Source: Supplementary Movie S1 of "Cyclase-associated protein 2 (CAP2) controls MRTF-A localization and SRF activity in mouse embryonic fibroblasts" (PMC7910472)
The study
The authors compare immortalised mouse embryonic fibroblasts (MEFs) from CAP2 knockout embryos with MEFs from CAP2+/+ littermates (controls), and test whether CAP2 affects actin turnover, the balance between monomeric and filamentous actin, and gene regulation that depends on actin.

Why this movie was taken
It is the control example of a fluorescence recovery after photobleaching (FRAP) experiment. A CAP2+/+ MEF, with no drug treatment, expresses GFP-actin (green) from a transfected plasmid. A circular region of the cytoplasm, about 5 µm across, is bleached with the laser. Single-panel confocal view, 63x objective with extra zoom, 35 °C. The clock at top right runs from -10 s to 95 s. Stated programme: 5 images 2 s apart before bleaching, three 1.5 s bleach pulses, then 10 images 2 s apart and 15 images 5 s apart, so the frame interval changes. The movie has no visible scale bar.

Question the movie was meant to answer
What happens to the GFP-actin signal in the bleached region over time, how fast, and to what extent?

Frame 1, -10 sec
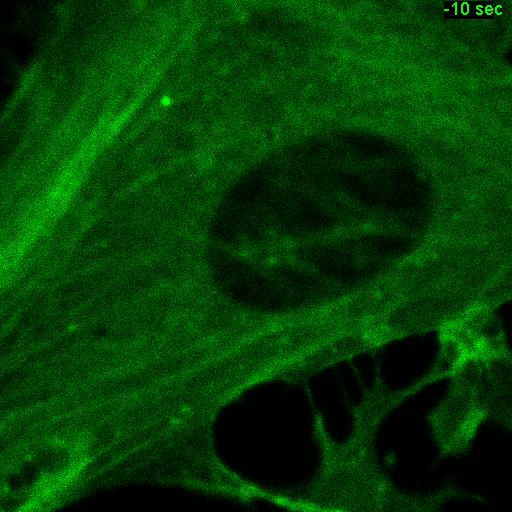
This fibroblast holds its actin in two exchanging pools, monomers (G-actin) that diffuse through the cytoplasm and filaments (F-actin), and GFP-actin joins both, so its brightness reports total tagged actin rather than either form. From other work, filaments add ATP-actin mainly at barbed ends and lose ADP-actin at pointed ends. Cofilin promotes disassembly, and CAP proteins help it and recharge monomers with ATP. Bleaching a cytoplasmic spot will test this cycle: unbleached monomers should diffuse in within seconds, whereas bleached subunits locked in filaments can be replaced only as those filaments turn over or move.

Before the bleach, the cell is well spread and its actin is intact. GFP-actin is concentrated in long parallel bundles, probably contractile stress fibres, the thickest running along one flank. Between them lies a haze that probably mixes monomers with filaments too fine to resolve. The nucleus is the dim oval, with little GFP-actin; the faint fibres crossing it probably lie above or below it, within the optical section. Along one margin, thin strands span cell-free gaps beside a bright, probably filament-rich meshwork. These may be retraction fibres or contacts with a neighbouring cell. No bleached region exists yet, so this frame sets the baseline for recovery.

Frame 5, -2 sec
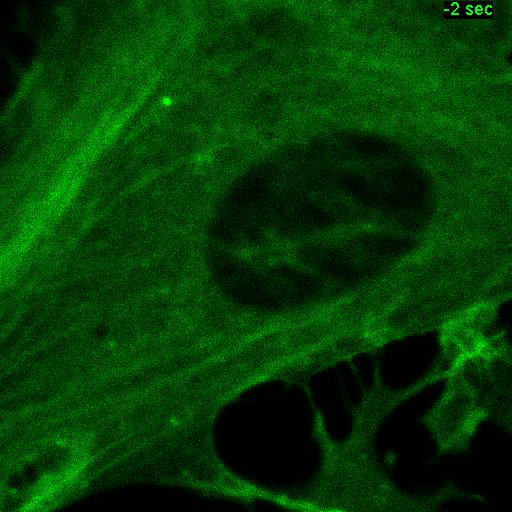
The cell's actin is near steady state across these last 8 seconds before bleaching. Stress fibres, nucleus and the strands across the gaps hold their positions, and the GFP-actin haze keeps about the same brightness. That doesn't mean actin is idle: where assembly balances disassembly, subunits can exchange without altering total signal, and this hidden flux is what the bleach should expose. The steady brightness also suggests that imaging itself destroys little GFP, and the fixed bundles make whole-cell movement an unlikely source of later recovery.

The bright marginal meshwork is the livelier part. Its strands shift slightly, and the adjoining small sheet looks less filled at its centre while its rim stays bright. This probably reflects local filament remodelling or membrane movement, though a slight focus change could contribute. A few small puncta in the cytoplasm also move or disappear, possibly short-lived actin patches or vesicle-associated actin. No bleached region is present yet.

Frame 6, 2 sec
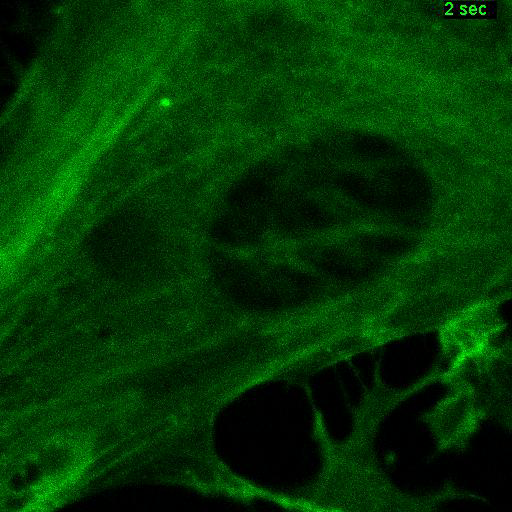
The bleach has silenced the GFP on actin in two places. One is the round patch of cytoplasm between the nucleus and the thick stress fibre bundle. The other is a straight strip, about 10 µm by 2 µm if the patch is 5 µm across, laid along a thinner stress fibre on the far side of the nucleus. The actin itself is probably still there: the light destroys the fluorophore, so filaments should stay in place as dark polymer while bleached monomers diffuse away. The movie therefore tests two kinds of actin, cytoplasmic mesh and a contractile fibre.

Both areas keep nearly half of their earlier brightness, with soft edges, and the cytoplasm between them is dimmed too, by roughly a quarter. Bleached actin has probably already spread out, and bright actin in, during the pulses. Even short actin oligomers diffuse at about 5 µm²/s in keratocyte fragments (PMC9252579), fast enough to cross such a spot in about a second. Weak bleaching is a less likely explanation: in the study's jasplakinolide-treated cell, whose filaments are locked, the same two shapes come out almost black with sharp edges. What stays dark here is therefore probably weighted toward filament subunits, and the bleached fibre has almost vanished against its surroundings.

The marginal sheet keeps changing shape, well away from the bleach.

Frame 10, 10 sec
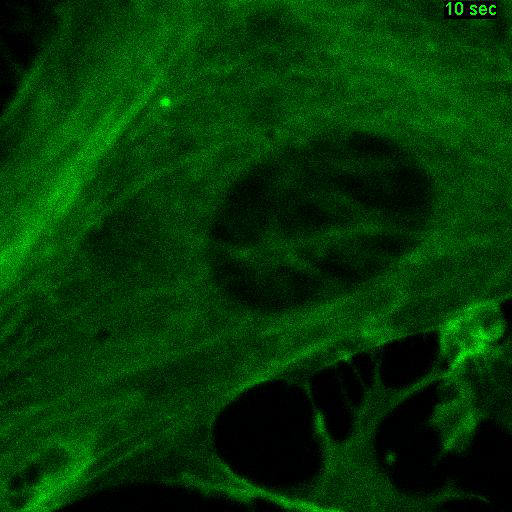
Bright actin is replacing bleached actin in both areas, gradually and without a sudden jump: the round patch climbs from about half to about 65% of its starting brightness over these 8 seconds, and the strip on the stress fibre nearly as far. Free diffusion alone should nearly refill areas this small within a few seconds, so the slower part probably reflects filaments shedding dark subunits and adding bright ones. The patch still looks darkest toward the thick bundle, but that side was slightly dimmer beforehand and bleached a little deeper, and both halves have regained the same share of their loss, so turnover need not be slower there. In the strip the gain is mostly haze: the fibre itself hardly stands out again, as expected if its subunits exchange slowly. The dim halo around the patch also fades as bleached monomers disperse. The surrounding fibres and nucleus barely move, which argues against cell movement filling the patch.

The marginal meshwork reorganises into a bright loop around a dark centre, and the hollow sheet beside it becomes a filled, jagged flap. Ruffling or membrane folding, probably driven by local actin assembly, could produce this.

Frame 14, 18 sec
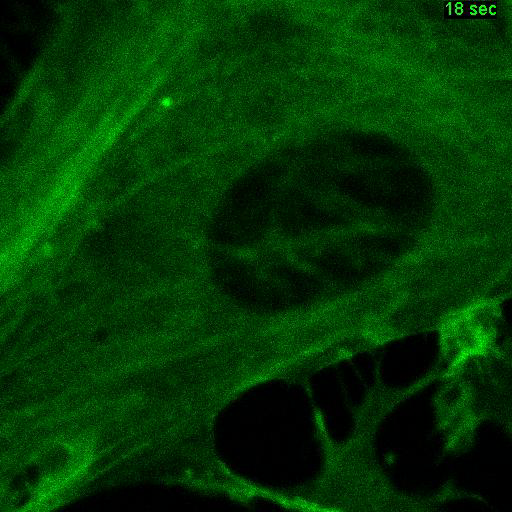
The bleached areas keep exchanging dark actin for bright, but more slowly: by 18 s the round patch has reached only about 70% of its starting brightness, a shallow deficit without a clear boundary. The gain is less than half of that over the preceding 8 seconds, as expected when the most exchangeable actin has already been replaced. What remains probably includes longer-lived filaments that must lose bleached subunits before bright monomers can take their place. The strip fits this: its haze has returned almost as far as the patch, yet the stress fibre along it has regained only about a tenth of its contrast. Both dark areas stay where they were made and the fibres beside them stay put, so local exchange explains the filling better than flow of intact filaments. Recovery is substantial but clearly incomplete.

At the margin, the meshwork loop loses its open centre as its far rim fades and actin concentrates inside it. Meanwhile the neighbouring flap thins and a small dark-centred ring becomes distinct within it by about 14 s. Both probably reflect ruffles folding and reopening; a macropinocytic cup is possible, but no uptake is visible.

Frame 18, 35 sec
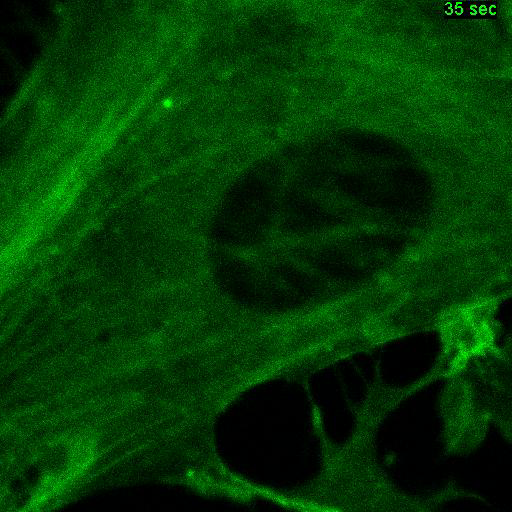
The bleached areas now exchange actin only slowly: the patch gains about 5% of its starting brightness over these 17 seconds and still lacks about a quarter at 35 s, compared with the clear filling in the first 10 seconds. This fits at least two populations, with fast monomers and short-lived filaments already replaced and the remaining dark subunits probably held in more stable filaments. The strip changes still less, and the stress fibre along it remains faint. The whole cell brightens by about 3% between 25 and 30 s, once images come 5 s apart instead of 2 s. This is probably GFP relaxing from a reversible dark state under gentler imaging, a known behaviour (PMC4169462), so it should not be counted as actin exchange. The deficits stay in place, again giving no sign of filament flow.

At the margin, the ring in the flap narrows, blurs by 30 s and is gone by 35 s, leaving a smoother, filled sheet. A fold flattening or closing is likely; uptake remains unproven. The neighbouring meshwork reopens a small dark centre, so its actin keeps remodelling within seconds while the stress fibres hold position.

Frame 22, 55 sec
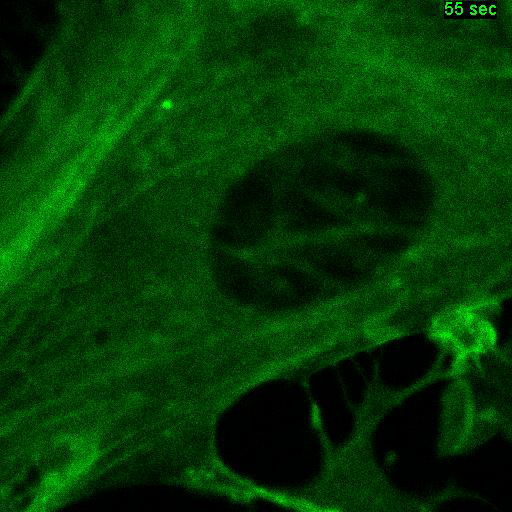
By 55 s, actin exchange in the bleached patch has slowed to a creep: it still lacks about a quarter of its starting brightness, almost as much as at 35 s. By eye this shallow deficit is easily lost in the normal unevenness of the cytoplasm, but the patch remains about a sixth dimmer relative to its rim than before the bleach. Most local actin has therefore been exchanged within a minute, while a minority probably sits in longer-lived filaments. The strip brightens slightly more, but its stress fibre has regained only about a sixth of its contrast, so that fibre turns over on a longer scale. In other fibroblasts too, most GFP-actin in stress fibres is stable over two minutes (PMC5158027). New puncta over the nucleus may be actin patches on the cell surface, since the fibres elsewhere stay equally sharp.

At the margin, the meshwork keeps its small dark centre while its rim thickens and extends toward the cell body, and short spikes stand out at its base. The flap, smooth at 35 s, gains a curved bright edge by 45 s that sharpens while its outer part thins. This is probably a new fold or ruffle with filaments concentrated along it. The stress fibres hold position.

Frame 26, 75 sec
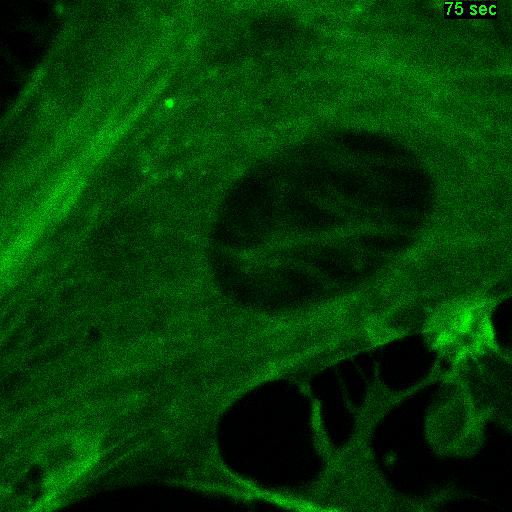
The bleached patch has not filled completely: by 75 s bright actin has brought it to nearly four fifths of its starting brightness, a gain of only a few percent in 20 seconds. The remaining deficit is too shallow to pick out by eye against the uneven cytoplasm. Much of the exchange is now probably bright for bright, which the signal cannot reveal, while a slow minority of dark subunits is still being replaced. The strip shows where such subunits can be held: its stress fibre begins to stand out again in its old position, but with only about a quarter of its former contrast. Its return in place, without sliding in from the ends, favours subunit exchange along the fibre. Small puncta sharpen between nucleus and thick bundle from about 65 s while those over the nucleus fade, possibly moving actin patches.

At the margin, the meshwork's rim breaks into bright clumps and streaks, and a diffuse sheet spreads from it toward the cell body by 65 s. The flap meanwhile swells steadily into a rounded lobe over the cell-free gap, with its curved ridge persisting. Local actin assembly probably drives this ruffle-like spreading, while the stress fibres hold position.

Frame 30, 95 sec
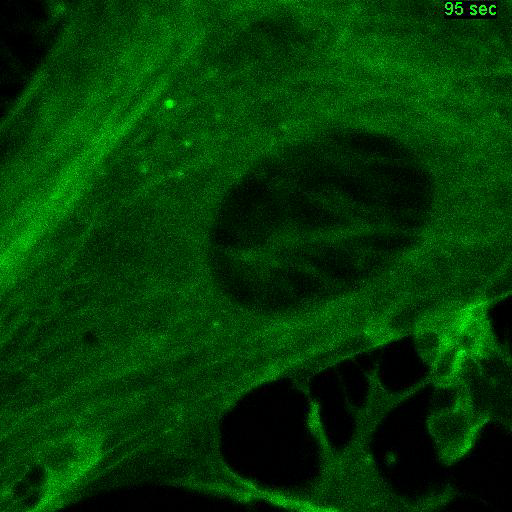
Actin in the bleached patch is still recovering slowly at 95 s, to about four fifths of its starting brightness, so neither full recovery nor a true plateau is reached. Half of the gain seen since 2 s came by about 10 s, and the rest has slowed to one or two percent per 10 s. This control cell therefore keeps most of its local cytoplasmic actin in monomers and turning-over filaments, with roughly a fifth of the signal still missing and probably locked in slower filaments. The bleached stress fibre lags further: the strip's overall brightness matches the patch, but the fibre has regained only about 40% of its contrast, while an unbleached neighbour keeps its own. The exact mobile fraction would need a longer recording.

At the margin, the meshwork pushes a thin rounded sheet over the neighbouring gap from about 80 s, while its bright clumps loosen into separate ridges around small dark openings. The flap stops swelling: its centre dims from 85 s, and by 95 s it has drawn into an angular shape with a bright far edge. It is probably folding or retracting, with that edge reflecting either fresh filament assembly or overlapping membrane. The thick stress fibres hold position.

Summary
This control fibroblast keeps its actin in exchanging monomer and filament pools. From -10 to -2 s the GFP-actin signal is near steady, because exchange is invisible while every subunit is equally likely to be tagged. The bleach, seen at 2 s, destroys fluorescence in two places: a round patch of cytoplasm between nucleus and thick bundle, and a strip along a thinner stress fibre on the far side of the nucleus. Both keep nearly half their brightness, and the cytoplasm between them dims, so bleached actin probably spread during the pulses. Bright actin then replaces dark: the patch reaches about 65% of its starting level by 10 s, 70% by 18 s, three quarters by 35 to 55 s and four fifths by 95 s, still rising. Diffusing monomers probably supply the early gain and filament turnover the slower remainder. Neither dark area moves and neighbouring fibres hold position, so local exchange explains recovery better than filament flow. The bleached stress fibre regains only about 40% of its contrast by 95 s. Meanwhile the thick stress fibres persist, while ruffle-like actin at the margin forms and loses folds within seconds to tens of seconds.

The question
GFP-actin in the bleached patch drops to about half (2 s), then recovers fast but incompletely. Corrected for brightness changes in distant cytoplasm, half of the recorded gain comes by about 10 s and two thirds by about 20 s; by 95 s roughly 65% of the deficit seen at 2 s is regained. About a fifth of the original signal is still missing, though by eye the deficit fades into the uneven cytoplasm after about 55 s. Most local actin is therefore exchangeable within about a minute, with a slower minority. In the study's jasplakinolide-treated cell, whose filaments are stabilised, the same areas go almost black and barely recover, so recovery here reflects actin exchange, not GFP regaining brightness by itself. The true mobile fraction stays uncertain because the curve is still rising, and fast exchange during the pulses is missed. One control cell says nothing about CAP2's effect.

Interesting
First, marginal actin repeatedly forms and loses dark-centred rings and curved ridges (18, 55, 95 s). The remodelling is certain; ruffles are likely and macropinocytic cups only possible. Fluorescent dextran uptake with a membrane marker would separate them, and Arp2/3 inhibition would test branched assembly.

Second, the bleached strip separates haze from fibre. Its overall brightness returns as in the patch, but the stress fibre stays faint beyond 55 s and reappears in place only from about 75 s. Slow subunit exchange along the fibre is likely, in line with mostly stable GFP-actin in stress fibres of other fibroblasts (PMC5158027). Confidence is moderate, since this is one fibre. Recording for several minutes and bleaching many fibres would give their turnover time, and comparing knockout cells would test whether CAP2 sets it.

Third, one strand spanning the cell-free gap carries a swelling that brightens from about 6 s, dims slightly around 45 s, and is clearly larger and brighter from 55 to 95 s. Actin could be accumulating under tension or travelling along the strand, or the strand could be entering focus. Confidence in local accumulation is moderate to low. Z-stacks with a cytosolic reference dye would separate accumulation from focus or volume, and cutting the strand by laser would test tension.

